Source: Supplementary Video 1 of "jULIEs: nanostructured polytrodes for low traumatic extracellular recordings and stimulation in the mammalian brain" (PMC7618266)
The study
The authors make thin, sharpened glass-metal microwires (outer diameter below about 30 µm), modify their tips electrochemically, and test them in the mouse brain for recording, stimulation and effects on tissue.

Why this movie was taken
It is part of the tests of how brain tissue responds to insertion. A single wire is moved by a micromanipulator along its own axis, in and out, in the dorsal olfactory bulb of a live, anaesthetised C57BL/6 mouse with the overlying skull and dura removed. Imaging is in vivo two-photon microscopy, in a single panel. Green: DiO, a dye coated onto the wire before insertion. Red: sulforhodamine 101, injected intraperitoneally to label blood vessels. Scale bar 50 µm. The methods give a 30 Hz acquisition rate, but no clock is printed and the playback speed is not stated; many frames in the file are repeats.

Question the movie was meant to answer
What happens to the blood vessels and surrounding tissue, if anything, as the wire moves through the brain?

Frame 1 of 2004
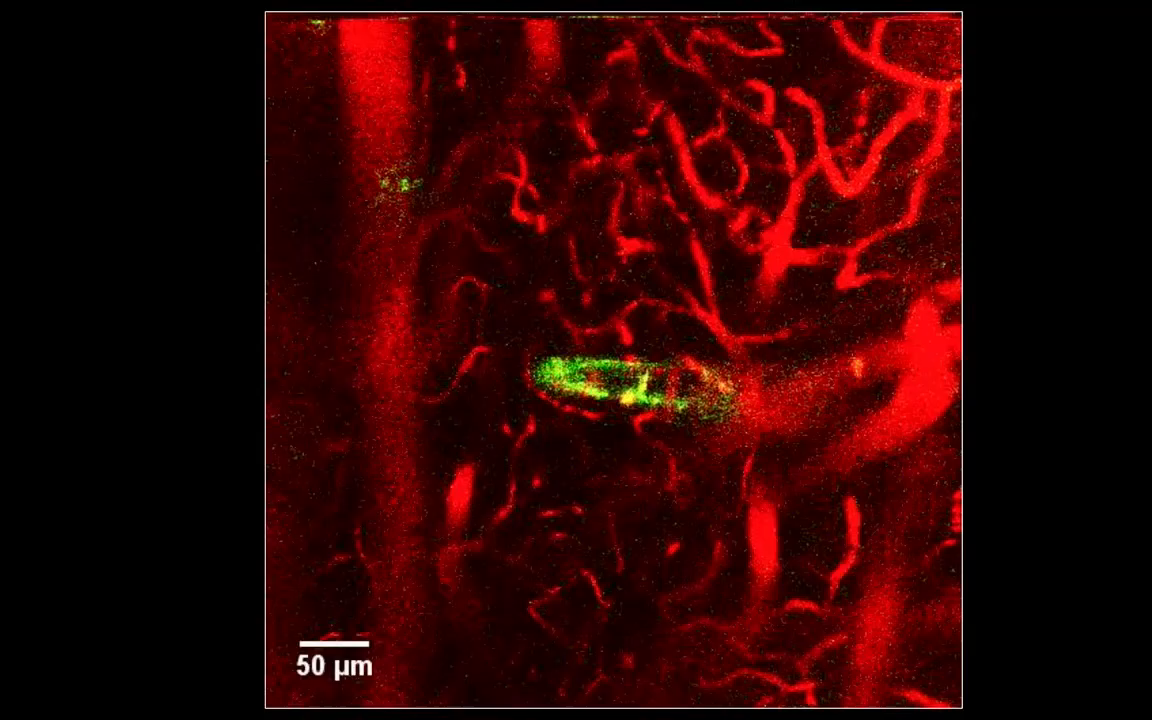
The dorsal olfactory bulb is packed with blood vessels. Wide vessels, probably pial or just beneath the surface, feed and drain a tortuous capillary mesh that brings oxygen and glucose to neurons and glia. In other work, the bulb's glomerular layer is especially capillary-rich. Endothelial cells joined by tight junctions, with pericytes and astrocyte endfeet, normally keep most plasma contents out of the tissue. Sulforhodamine 101 fills the plasma here, so a torn vessel should spill dye as a spreading haze, while a compressed one should narrow, bend or dim. The dye is an imperfect leak marker, because in other work sulforhodamines given intravenously cross the barrier and stain astrocytes (PMC3324425); here the capillaries stand out and the tissue between them is dark. The moving wire tests whether vessels and soft neuropil tear, get dragged along, or deform and slip past it.

The wire already lies in the tissue. Its DiO coating marks an elongated, hollow outline roughly 25–30 µm across, close to the stated diameter, so probably an oblique cut through the shaft, or else dye left along its track. Capillaries within a few micrometres remain filled, and some vessel signal overlaps the outline, though one optical plane cannot show whether those vessels touch the wire. One end approaches a large, diffuse vessel, whose blur more likely reflects depth than leakage. No obvious plasma pool surrounds the wire, so the nearby circulation looks largely intact, although flow itself cannot be judged from one frame. DiO specks over the other large vessel may be shed coating.

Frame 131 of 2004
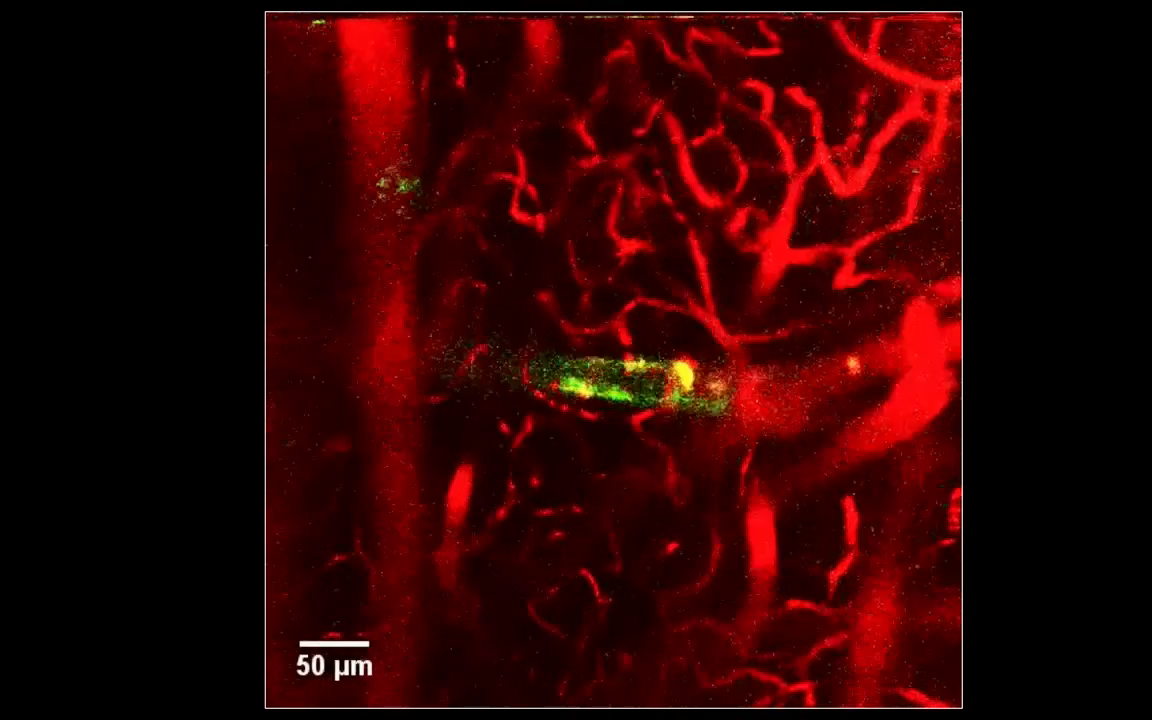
The wire is now sliding along its axis toward the long vessel, and most of the neighbouring tissue stays put rather than being dragged along. DiO patches travel steadily that way by roughly 80 µm, so much of the dye is on a moving surface, which weakens the earlier idea that it simply marks an old track. Whether this is insertion or withdrawal is unclear.

A capillary crossing the wire's outline and a beaded one along its edge remain filled and nearly stationary as patches pass. The crossing vessel probably runs just above or below the shaft, or presses against its side. Fluid and compliant neuropil may let the smooth glass slip with little shear.

Beyond the wire's original end, a capillary dims and appears more broken as faint DiO reaches it. It may be pushed out of focus or squeezed, though other thin vessels farther away also fade, favouring a slight depth shift. No spreading plasma haze suggests rupture.

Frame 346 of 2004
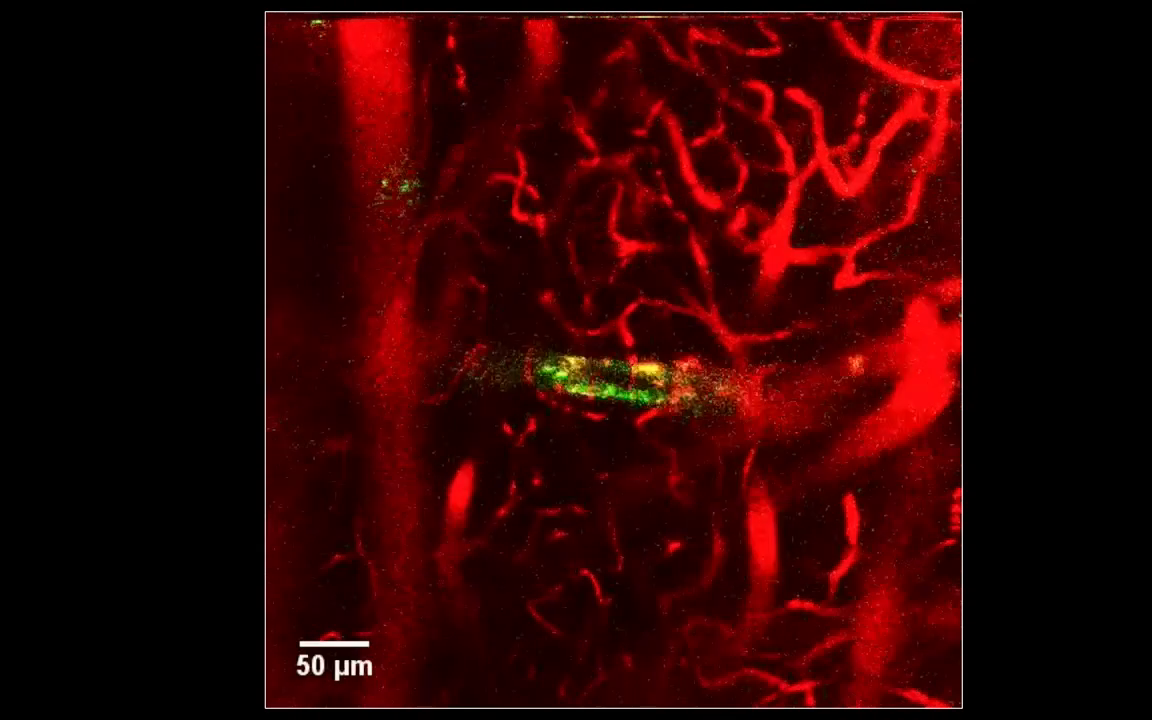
The wire keeps sliding toward the long vessel, stops, and has just begun to reverse, and the capillaries beside it show how far the tissue will give. The brightest DiO patch travels roughly 85 µm, most of it in the first half, and comes to rest near frame 300. Vessels next to the wire creep about 2 µm farther the same way early in the interval and then hold, so the neuropil probably stretches to a limit beyond which the shaft slips.

In the last 15–20 frames the wire moves back by only about 4 µm, and the nearest vessels return with it by about 3 µm, more than distant ones. At this turn the tissue probably clings to the shaft and unloads with it.

The capillary crossing the outline stays filled as the coating passes, and a short vessel segment at the wire's edge shows more clearly once the DiO moves off it. So some patches with mixed signal are probably strong DiO spilling into the plasma channel, since they travel with the wire.

The outline's leading edge hardly advances although the dye moves, which favours an oblique optical slice through a sliding shaft. The capillary ahead of the wire still shows, arguing against its rupture. No plasma pool spreads behind the dye.

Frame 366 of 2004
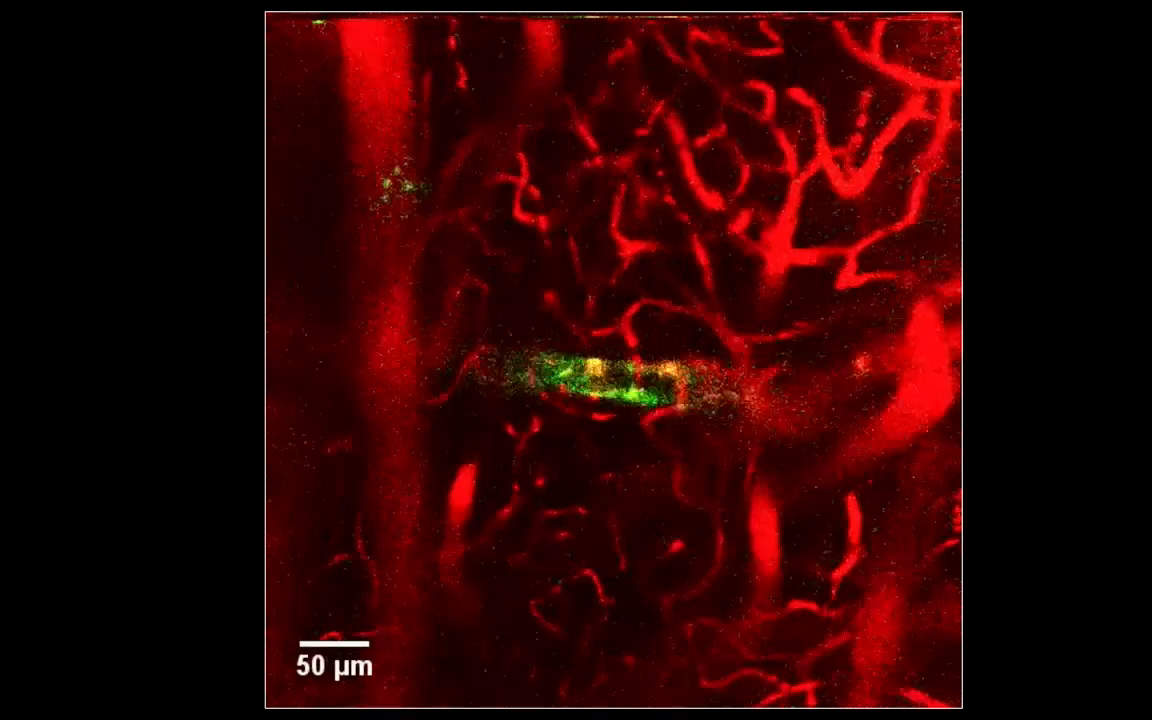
The wire is now sliding back along its axis, away from the long vessel, and the tissue follows only part of the way. Two DiO patches move together by roughly 15 µm, starting slowly.

The capillary crossing the shaft shifts about 2–3 µm the same way and stays filled. Vessels well to the side shift about 1.5 µm, and those beyond the far end of the wire hardly move. A displacement that falls with distance points to drag transmitted from the shaft. The neuropil probably unloads elastically before the shaft slips. A second vessel at the edge of the dye-rich segment now shows as a hook running across the wire.

The capillary near the long vessel, earlier dim and broken, appears continuous again, so it was displaced or squeezed reversibly rather than torn. Thin vessels away from the wire also appear and fade, indicating that the tissue shifts in depth as the load reverses. The blurred plasma band behind the wire begins to dim. It may be moving out of focus or being squeezed, but a growing leak should brighten and spread. Reversing the load therefore causes no visible bleed in this plane.

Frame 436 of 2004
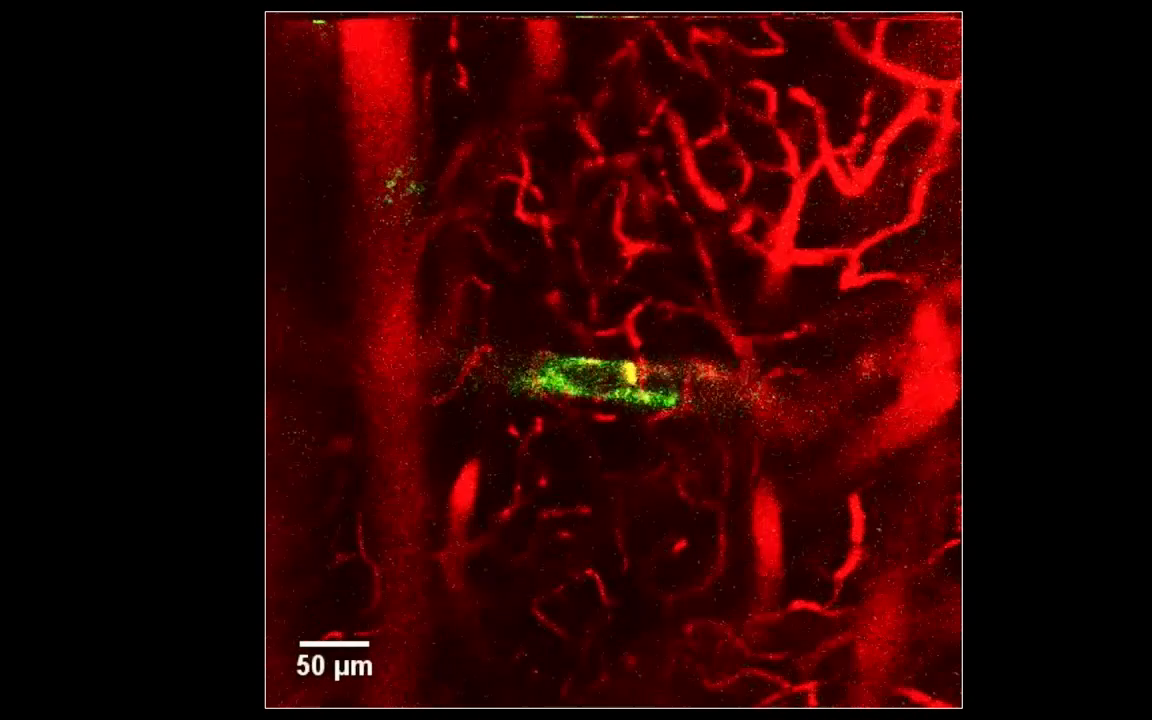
The wire keeps sliding back, away from the long vessel, while the tissue gives a little and lets it slip past. Three DiO patches, slow at first and then steady, each travel roughly 25 µm, whereas the crossing capillary and the hook-shaped vessel follow by only about 2–4 µm and stay filled. Vessels well to the side shift about 1 µm and those beyond the wire's far end scarcely move. Brain movement should carry the whole field more evenly, so weak elastic drag from the shaft is the likelier cause.

The mixed-signal patch reaches the crossing capillary by the end, but it already had that signal before arriving, which supports dye spillover rather than plasma leaking there.

The arched capillary feeding into the crossing segment dims along its top, while an oblique vessel beside it becomes continuous. The blurred plasma band behind the wire keeps dimming too. Together these suggest that the dragged tissue has also changed depth, though mild compression is possible. No plasma haze spreads, so continued sliding causes no visible rupture in this plane.

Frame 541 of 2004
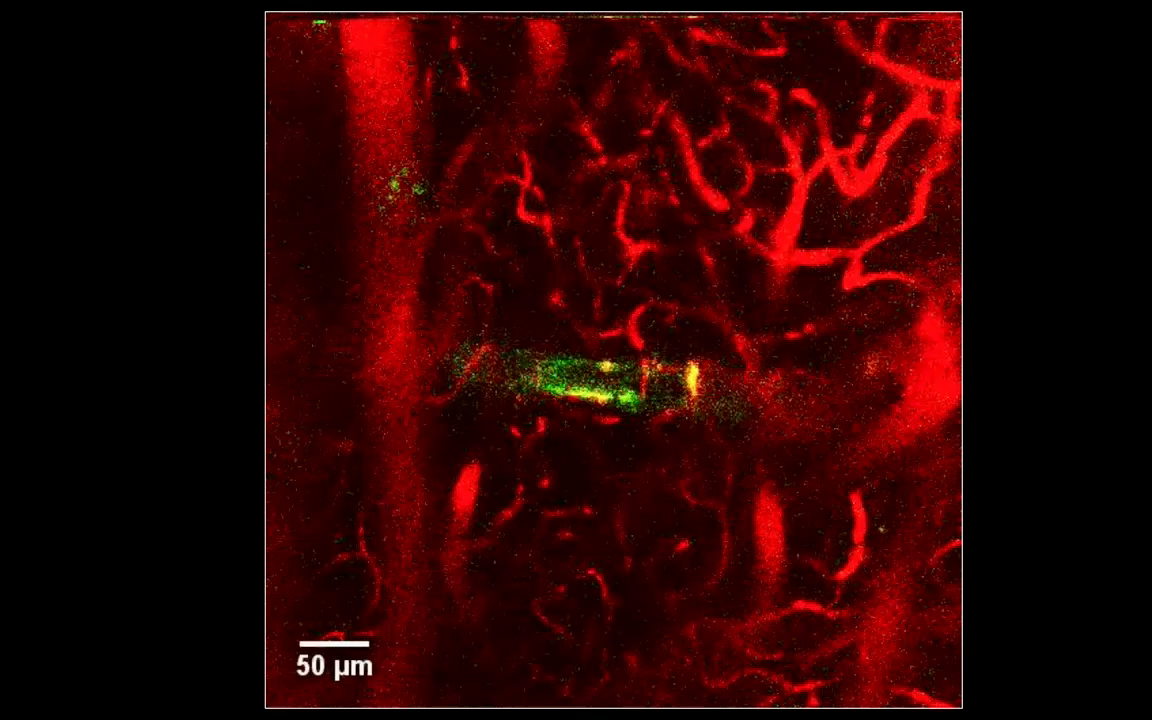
The wire keeps sliding back, away from the long vessel, and the tissue follows only a little more. The bright mixed-signal patch advances fairly steadily by about 45 µm, while the crossing capillary and its neighbours move about 2 µm the same way and distant vessels less. Tissue that first kept up with a large share of the wire's motion now takes only a few per cent of it. This is what a friction-limited stretch would do as it approaches slipping, rather than drag that builds up with travel.

The patch passes the crossing capillary and separates from it, and the vessel emerges still filled. This confirms that the patch rides on the wire, and its plasma-channel signal is probably dye spillover, though carried stained material is possible. It now overlaps the hook-shaped vessel, making that vessel hard to judge.

DiO dims at the far end as more appears behind, fitting a tilted shaft sliding through the plane. The oblique vessel breaks up again while the neighbouring arch's descending limb sharpens, suggesting another depth shift. No plasma haze spreads along the path.

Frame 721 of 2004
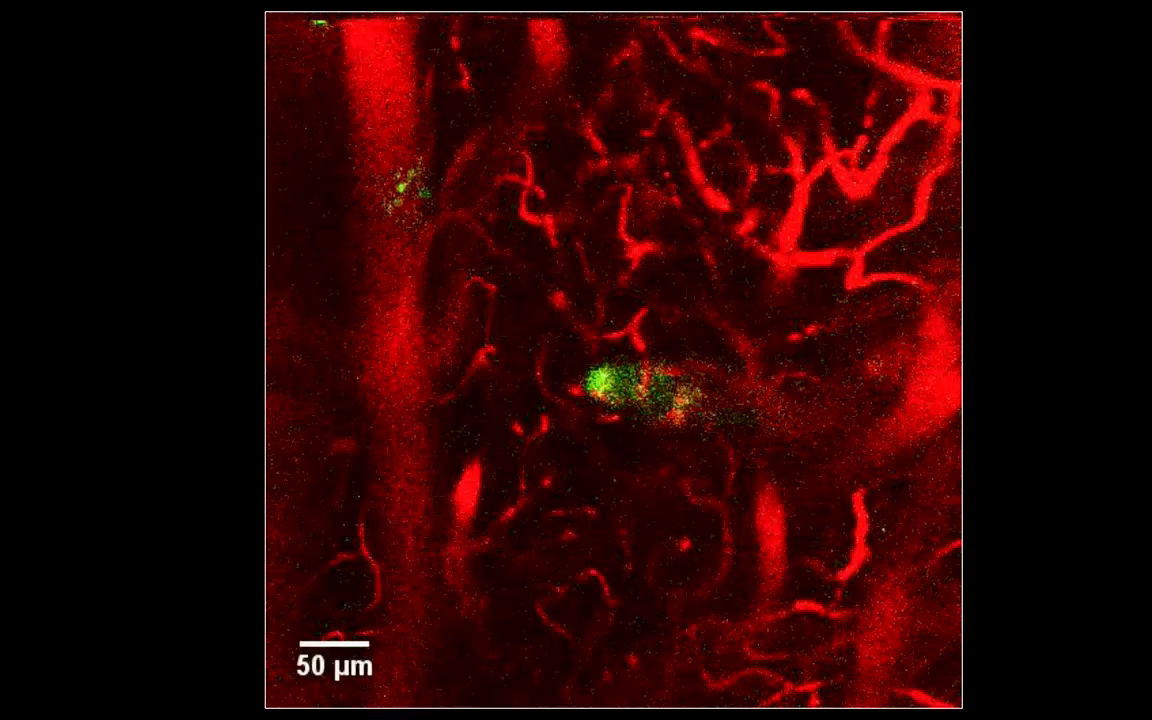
The wire is being withdrawn, and the tissue behind its tip keeps its vessels. The DiO outline's far end becomes rounded and bright, then retreats from the long vessel by roughly 100 µm over the interval, probably the tip itself rising back into the plane. That settles the direction left open earlier: the first stroke was probably insertion and this one withdrawal. The dimmer, smaller end now suggests the tip is leaving the plane.

The oblique capillary that overlapped the outline's far end is now exposed, filled and joined to the neighbouring arch, and a thin curved capillary appears beside the vacated path. They had probably been displaced, hidden or out of plane rather than severed. The crossing capillary also stays filled and nearly fixed as the shaft slides past.

Little DiO remains in the vacated path and no plasma pools there. The soft neuropil probably closes elastically behind the tip, but unlabelled cells and fluid cannot show this directly.

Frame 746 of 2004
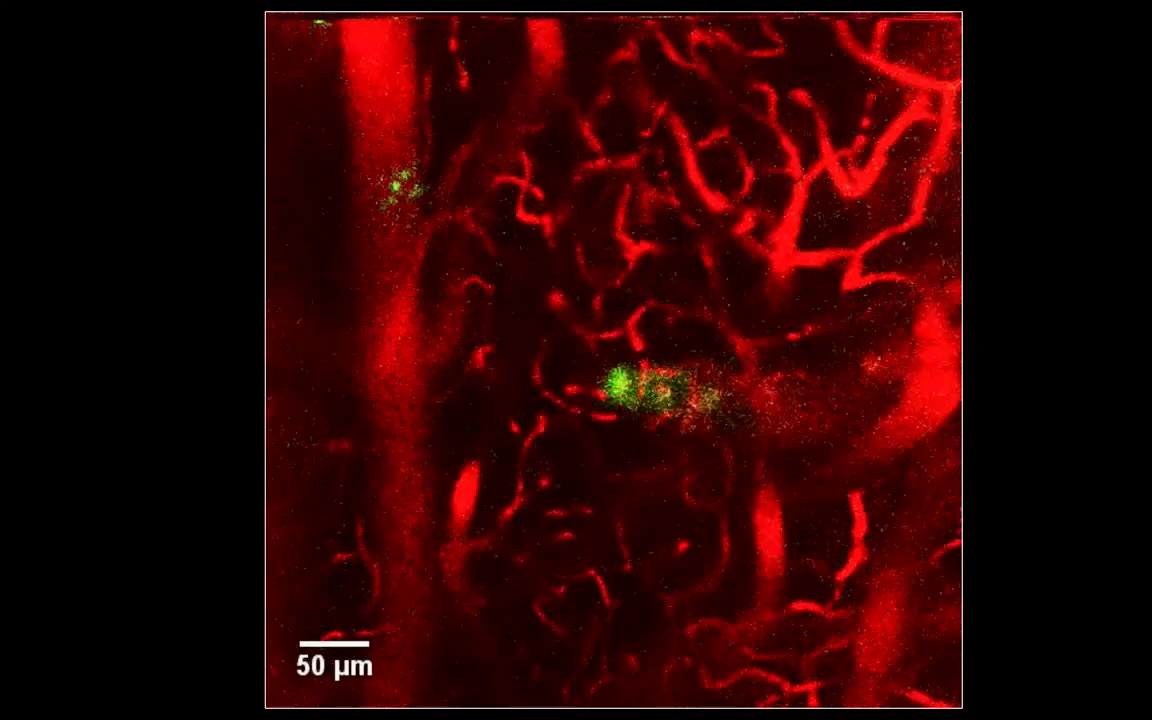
The wire keeps withdrawing slowly and steadily, and the vessels around it stay behind, filled with plasma dye. The rounded DiO end and a trailing mixed-signal patch move back together by roughly 15 µm. The crossing capillary shifts only 1–2 µm, and in the opposite direction, as do vessels far from the wire, so this looks like brain motion rather than drag by the shaft.

The hook-shaped vessel, which was hard to judge under passing dye, shows clearly again as that patch moves off it, so it was masked rather than torn.

An arched capillary now links the vessels beside the wire to one farther along, and a capillary loop well away from it fills out, while the oblique capillary exposed earlier near the long vessel breaks up. Gains and losses this widespread suggest the tissue changed depth, perhaps partly by rebounding as the wire retreats, rather than vessels opening or closing. No plasma haze spreads from the vacated path.

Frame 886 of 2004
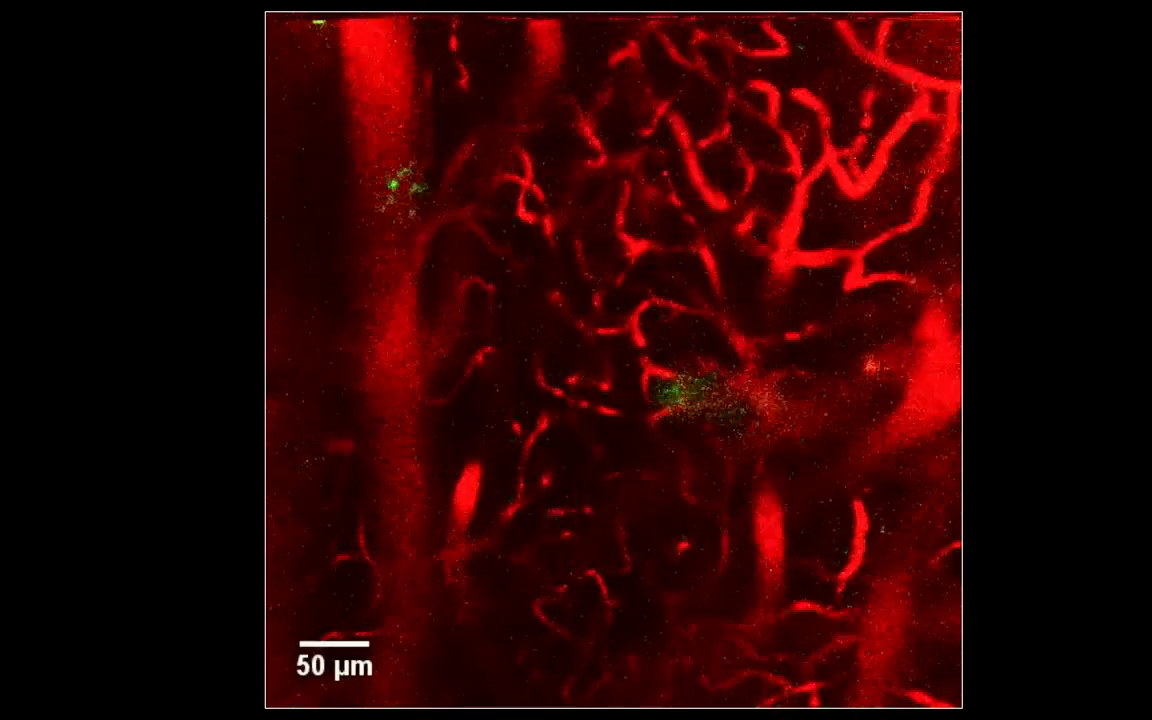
The wire tip withdraws past the crossing capillary, which survives its passage. The rounded DiO end retreats by roughly 40 µm, most of it in the first half, then creeps and dims as the tip probably leaves the plane. The crossing capillary and the hook-shaped vessel emerge still filled and appear to join at a small fork ahead of the dye. They stay within a few micrometres of their earlier places, so the shaft slid by without visibly severing them or carrying them along.

Near the end, between frames 877 and 881, vessels change appearance in a single step: the arch above the fork becomes more continuous, vessels well off the wire's path brighten, and a distant loop fades. The wire is almost still, and such an abrupt, lasting change far from it is unlikely to be a vascular response. It is probably a join in the recording or a refocus, so timing and tissue changes cannot be read across it. The same vessels are nevertheless present, filled and within about 1 µm of their places on both sides.

No plasma spreads into the vacated path, so the vessel walls look intact here, though flow and subtler barrier damage cannot be judged.

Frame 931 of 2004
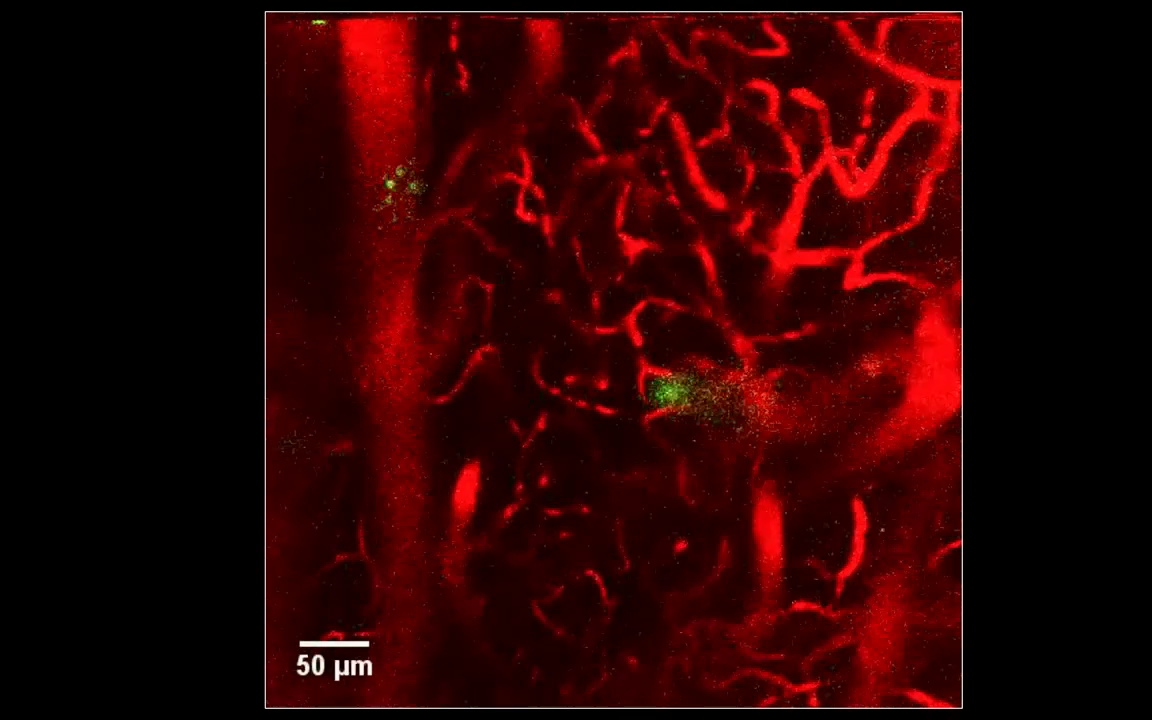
The wire has reached the end of its withdrawal and is beginning to edge back in, with the tissue at its tip moving alongside. The rounded DiO end first holds beside the capillary fork, then drifts about 4–5 µm toward the long vessel while it brightens and becomes more compact, as expected if the tip settles back into the plane. The fork shifts about 2–3 µm the same way, whereas most distant vessels move less. That local excess favours the tip pushing or gripping the surrounding neuropil over brain motion alone, though the displacement is small.

The fork's two arms flank the dye and remain filled, so the vessels are not visibly squeezed shut by the slow tip. A short capillary beyond the arch becomes more continuous while one well off the path fades, fitting a slight depth shift.

The blurred plasma signal behind the dye brightens slightly late in the interval but does not expand. Its return as the tissue shifts back suggests a vessel coming into focus, although one plane cannot exclude a small leak.

